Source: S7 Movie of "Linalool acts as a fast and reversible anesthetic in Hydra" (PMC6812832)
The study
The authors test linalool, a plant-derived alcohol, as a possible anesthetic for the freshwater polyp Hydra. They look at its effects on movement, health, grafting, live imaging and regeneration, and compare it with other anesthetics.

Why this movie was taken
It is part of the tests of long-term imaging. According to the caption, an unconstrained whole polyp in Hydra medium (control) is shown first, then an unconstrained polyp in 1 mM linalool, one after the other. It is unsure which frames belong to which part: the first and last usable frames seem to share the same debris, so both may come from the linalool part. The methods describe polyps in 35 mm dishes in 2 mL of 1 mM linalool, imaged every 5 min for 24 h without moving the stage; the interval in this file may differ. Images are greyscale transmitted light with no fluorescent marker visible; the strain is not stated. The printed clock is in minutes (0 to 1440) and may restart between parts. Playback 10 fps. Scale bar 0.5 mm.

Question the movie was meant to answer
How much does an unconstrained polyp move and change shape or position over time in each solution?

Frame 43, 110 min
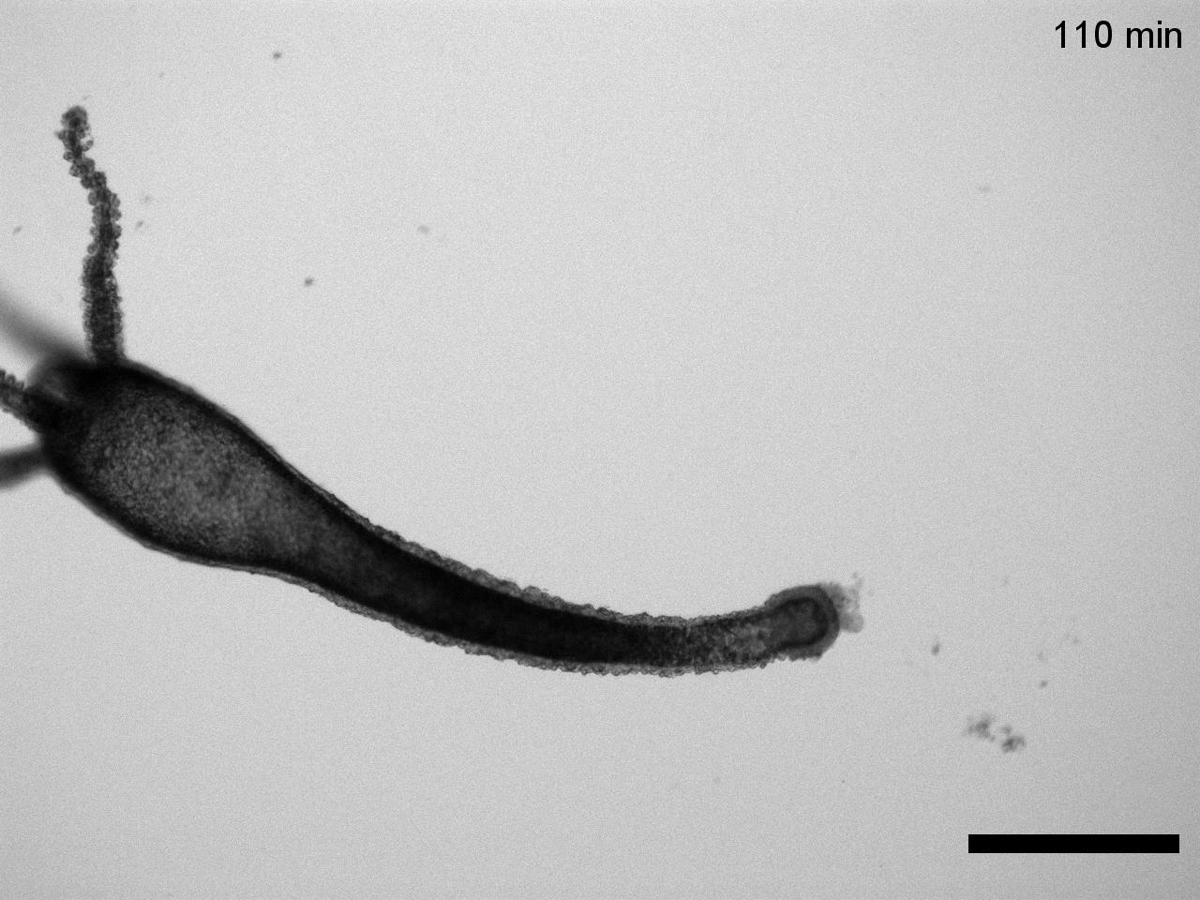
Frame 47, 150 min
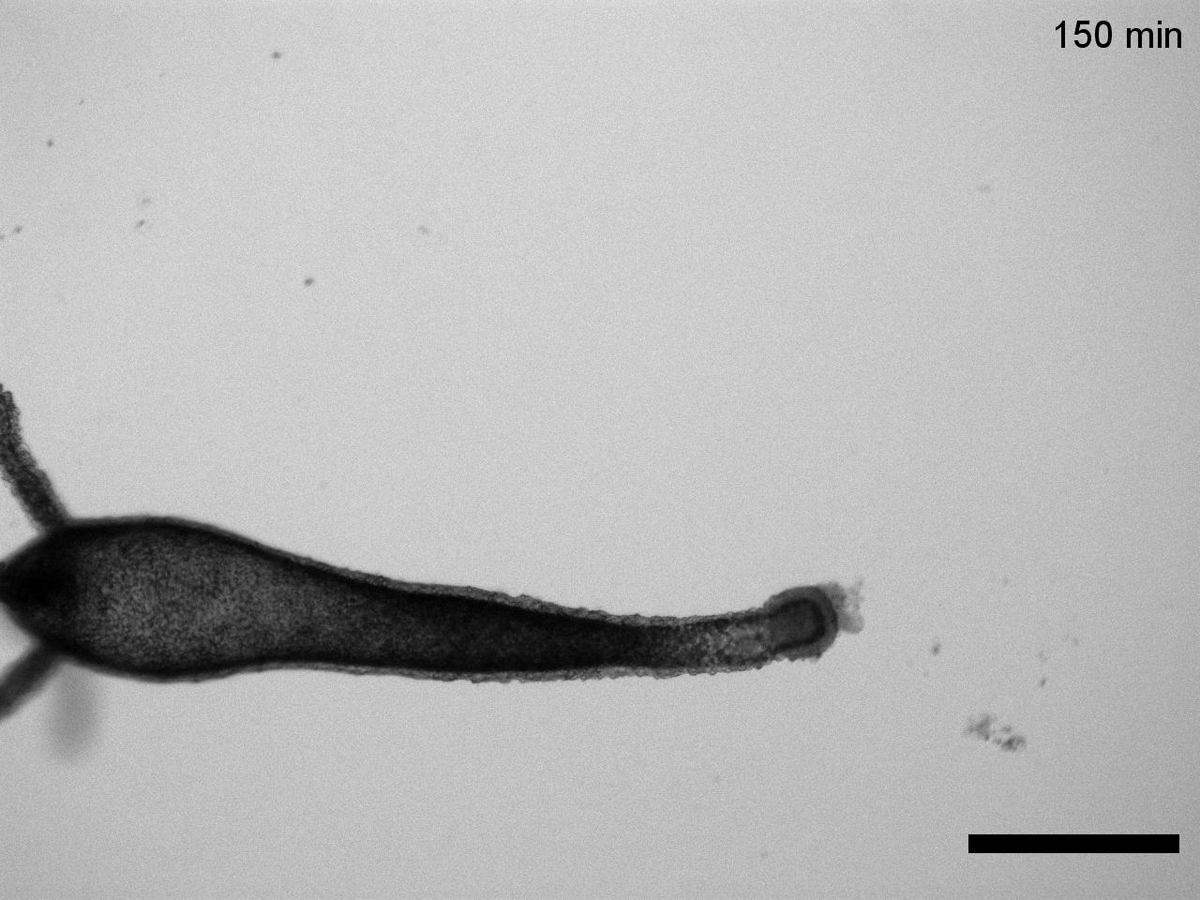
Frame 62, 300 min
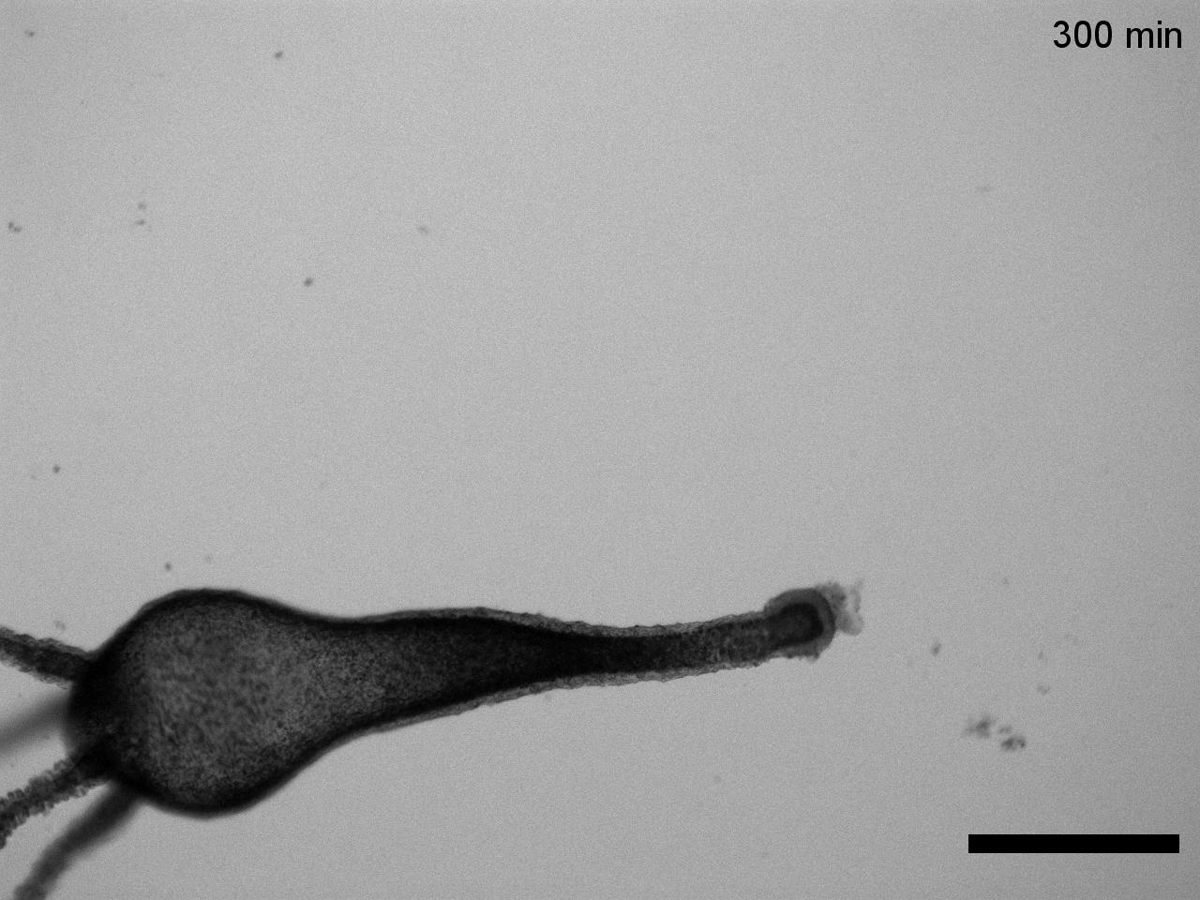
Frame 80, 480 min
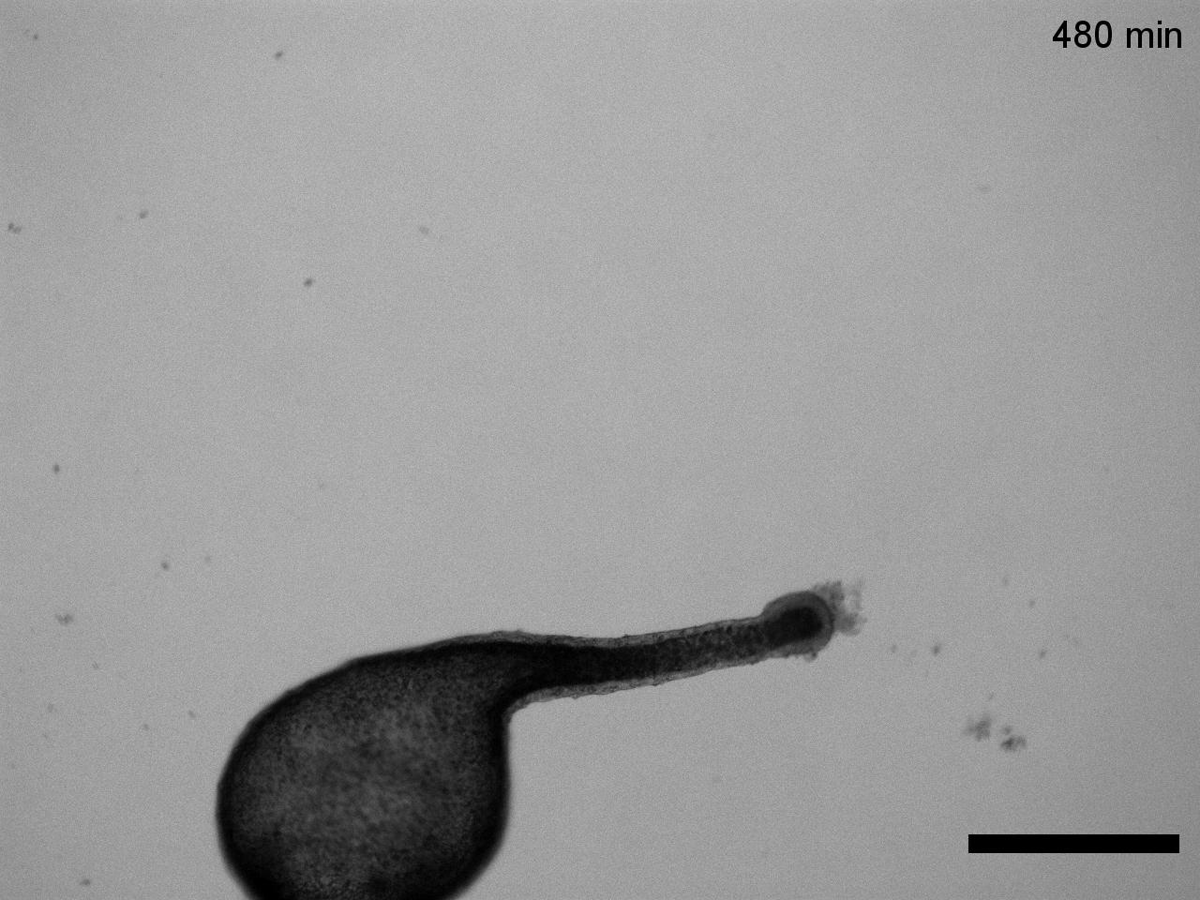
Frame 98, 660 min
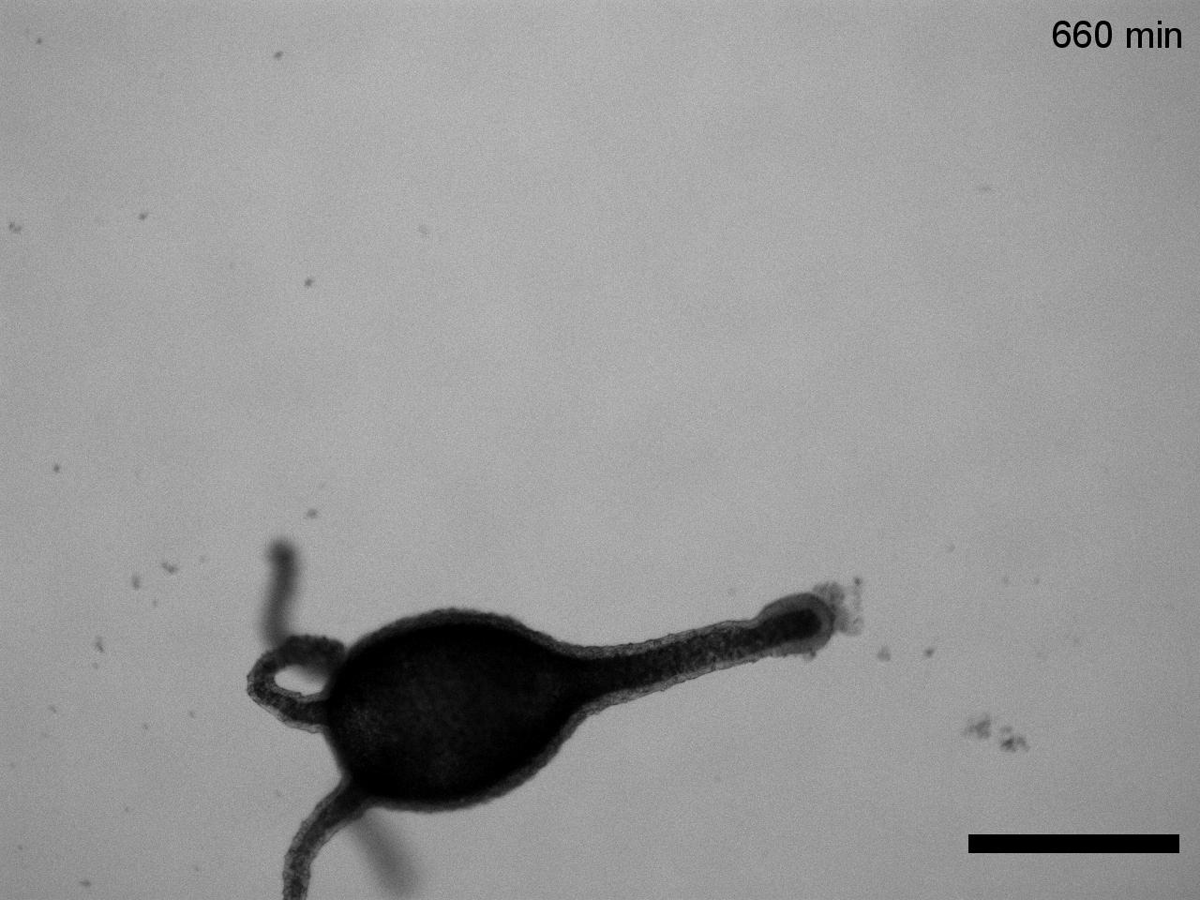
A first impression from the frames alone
Hours-long inflation of the gut region in linalool, then deflation: one slow fill-and-empty cycle. Seen: the upper body widens from about 0.4 mm (110 min) to about 0.65-0.7 mm (480-610 min), becomes almost spherical, then narrows to about 0.48 mm by 660 min with no matching swelling of the stalk. Rough geometry from these sizes (initial tube about 3 x 0.2 mm, later near-sphere of 0.65-0.7 mm) suggests enclosed volume rises, so redistribution alone probably cannot explain it. Established: Hydra takes up water osmotically and voids it, and nerve-free polyps, which hardly contract, become distended. Inference: linalool suppresses the contractions or mouth opening that normally remove water, so the anesthetic may cause a side effect in osmotic balance that matters for long imaging.

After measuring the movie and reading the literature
One anesthetized Hydra inflates, drains, then partly refills
In the one Hydra polyp filmed for a day in the anesthetic linalool, estimated body volume about doubled over eight hours, fell by about 60% in a little over an hour without a visible contraction, then later partly refilled and fell again; the cause was not tested.

The cause of this event is untested: osmolarity was not varied, there is no undrugged 24 h control, and only one polyp was followed. No further test was possible with the files and calls left. What is seen is firm enough to describe.

Hydra lives in water far more dilute than its tissues. Water enters, collects in the gut and must leave; contraction bursts are thought to expel much of it (PMC7452734). Linalool stops spontaneous contractions (source paper).

Title cards place the event wholly in the linalool part. The widest diameter grows from about 0.4 mm at 110 min to 0.69 mm at 600 min. Treating the body as round in section, volume rises from about 0.105 to 0.20 mm3. Draining starts between 610 and 620 min: volume falls to 0.078 mm3 by 680 min, close to an exponential with a 22 min time constant. The stalk does not swell, and summed optical density, a rough index of tissue, is unchanged. The first reader's "one cycle" is incomplete: the polyp partly refills to 0.12 mm3 by 1200 min and is back at 0.082 mm3 by 1300 min, the fall being partly off-field.

The drain is the stronger half: width, projected area, volume and transmission all fall. The fill depends more on assumed roundness, because the body shortens as it widens, projected area barely changes, and transmission does not rise. Filling also stalls at 450-570 min and is absent from 680 to 930 min, which a steady inflow into a closed gut would not give; a leaky opening is one way out, unproven.

Osmotic filling with suppressed expulsion remains the best explanation. Nerve-free Hydra have the same swollen gut and narrow stalk (PMC10770230), and regenerating spheroids fill osmotically and empty repeatedly (PMC8664257). Direct effects of linalool on transport or tone would look alike. Fading drug could explain the drain, but movement is low from 610 to 930 min and the paper reports anesthesia lasting three days. No jet, tear or debris burst was seen, so the exit is unknown.

The paper uses the movie to judge immobilization. It mentions a lollipop shape in decapitated animals but, in the passages and figures opened, not this event. Its coverslipped 48 h polyp shows no sphere at five of five printed times, which speaks against generality. Four other movies last seconds and cannot test it.

This is a real event in one polyp and a new case of known Hydra water balance: a caution for day-long imaging in linalool, and a lead on slow, apparently contraction-free draining.

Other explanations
1. Fixed volume shifted from stalk to upper body. For: projected area is nearly constant in fill 1. Against: estimated volume doubles, then falls 60%; stalk does not swell. 0.05 for fill 1; under 0.02 for the drain.
2. Tilt, focus, non-round section or segmentation artefact. For: axial symmetry is assumed and transmission does not track fill 1. Against: width is tilt-independent, edges stay in focus, and drain 1 shows in width, area, volume and transmission. 0.07 for fill 1; 0.02 for the drain.
3. Linalool wore off and a recovered contraction emptied the gut. For: linalool is volatile, volume is 2 mL, movement is larger at 930-1210 min (median centroid step 0.09 against 0.04 mm/10 min at 110-400 min) and contractions between 10-min frames cannot be excluded. Against: movement is low at 610-930 min (0.022-0.027); paper says surviving animals stay anesthetized for 3 days (S9 Fig). 0.2.
4. Direct effect of linalool on ion or water transport, tone or tissue health. For: specks rise throughout (8 to about 70 per 100,000 px); paper reports shedding in regenerating columns. Against: 100% survival and no excess dead cells at 3 days (S9 Fig, Fig 6B). Not separable here. 0.25.
5. Ordinary behaviour of an undrugged resting polyp. No long control exists (1 polyp, 90 min, contracting). 0.1.
6. Exit by wall rupture or an aboral pore. No tear or jet seen; speck density 51, 43, 52 per 100,000 px at 550, 610, 670 min is uninformative. 0.2.
The rivals are not all exclusive, so these do not sum to one.

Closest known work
Nearest: PMC7452734 (opened, passages): osmotic water accumulation in the gut is proposed to swell Hydra and trigger contraction, and body width depends on osmolarity. Left as new: a multi-hour fill and slow drain in one intact polyp under an anesthetic.
PMC10770230 (opened, passages): nerve-free Hydra have swollen gastric regions and narrow peduncles. Same shape; chronic, not seen to fill and drain in hours.
PMC8664257 (opened, passages): regenerating spheroids inflate osmotically and deflate by rupture, earlier once a mouth exists; sucrose slows filling. Same fill-and-empty pattern; regenerating fragments, not a drugged adult.
PMC6812832 (source, opened): lollipop shape in linalool-treated regenerates at 3 days.
PMC3882753 (abstract from search only): blocking nerve gap junctions reduces contractions; swelling not checked. Macklin 1973 and Benos & Prusch 1972/1973 are cited in PMC7452734; not read.

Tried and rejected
Mobile-speck counts as a sign of egestion: no step at the drain, uninformative. Equal constant filling rate in both cycles: dropped, it held only in a chosen late window. Transmission as a check on fill 1: did not rise, reported as against. Fixed-volume redistribution and tilt: rejected for the drain, unlikely but less firmly excluded for fill 1. Volumes before 110 min, in the control, and in clipped frames (for example 1230-1250 min): not used as evidence. First segmentation gave no output and was redone at half resolution. No published adult filling rate found.

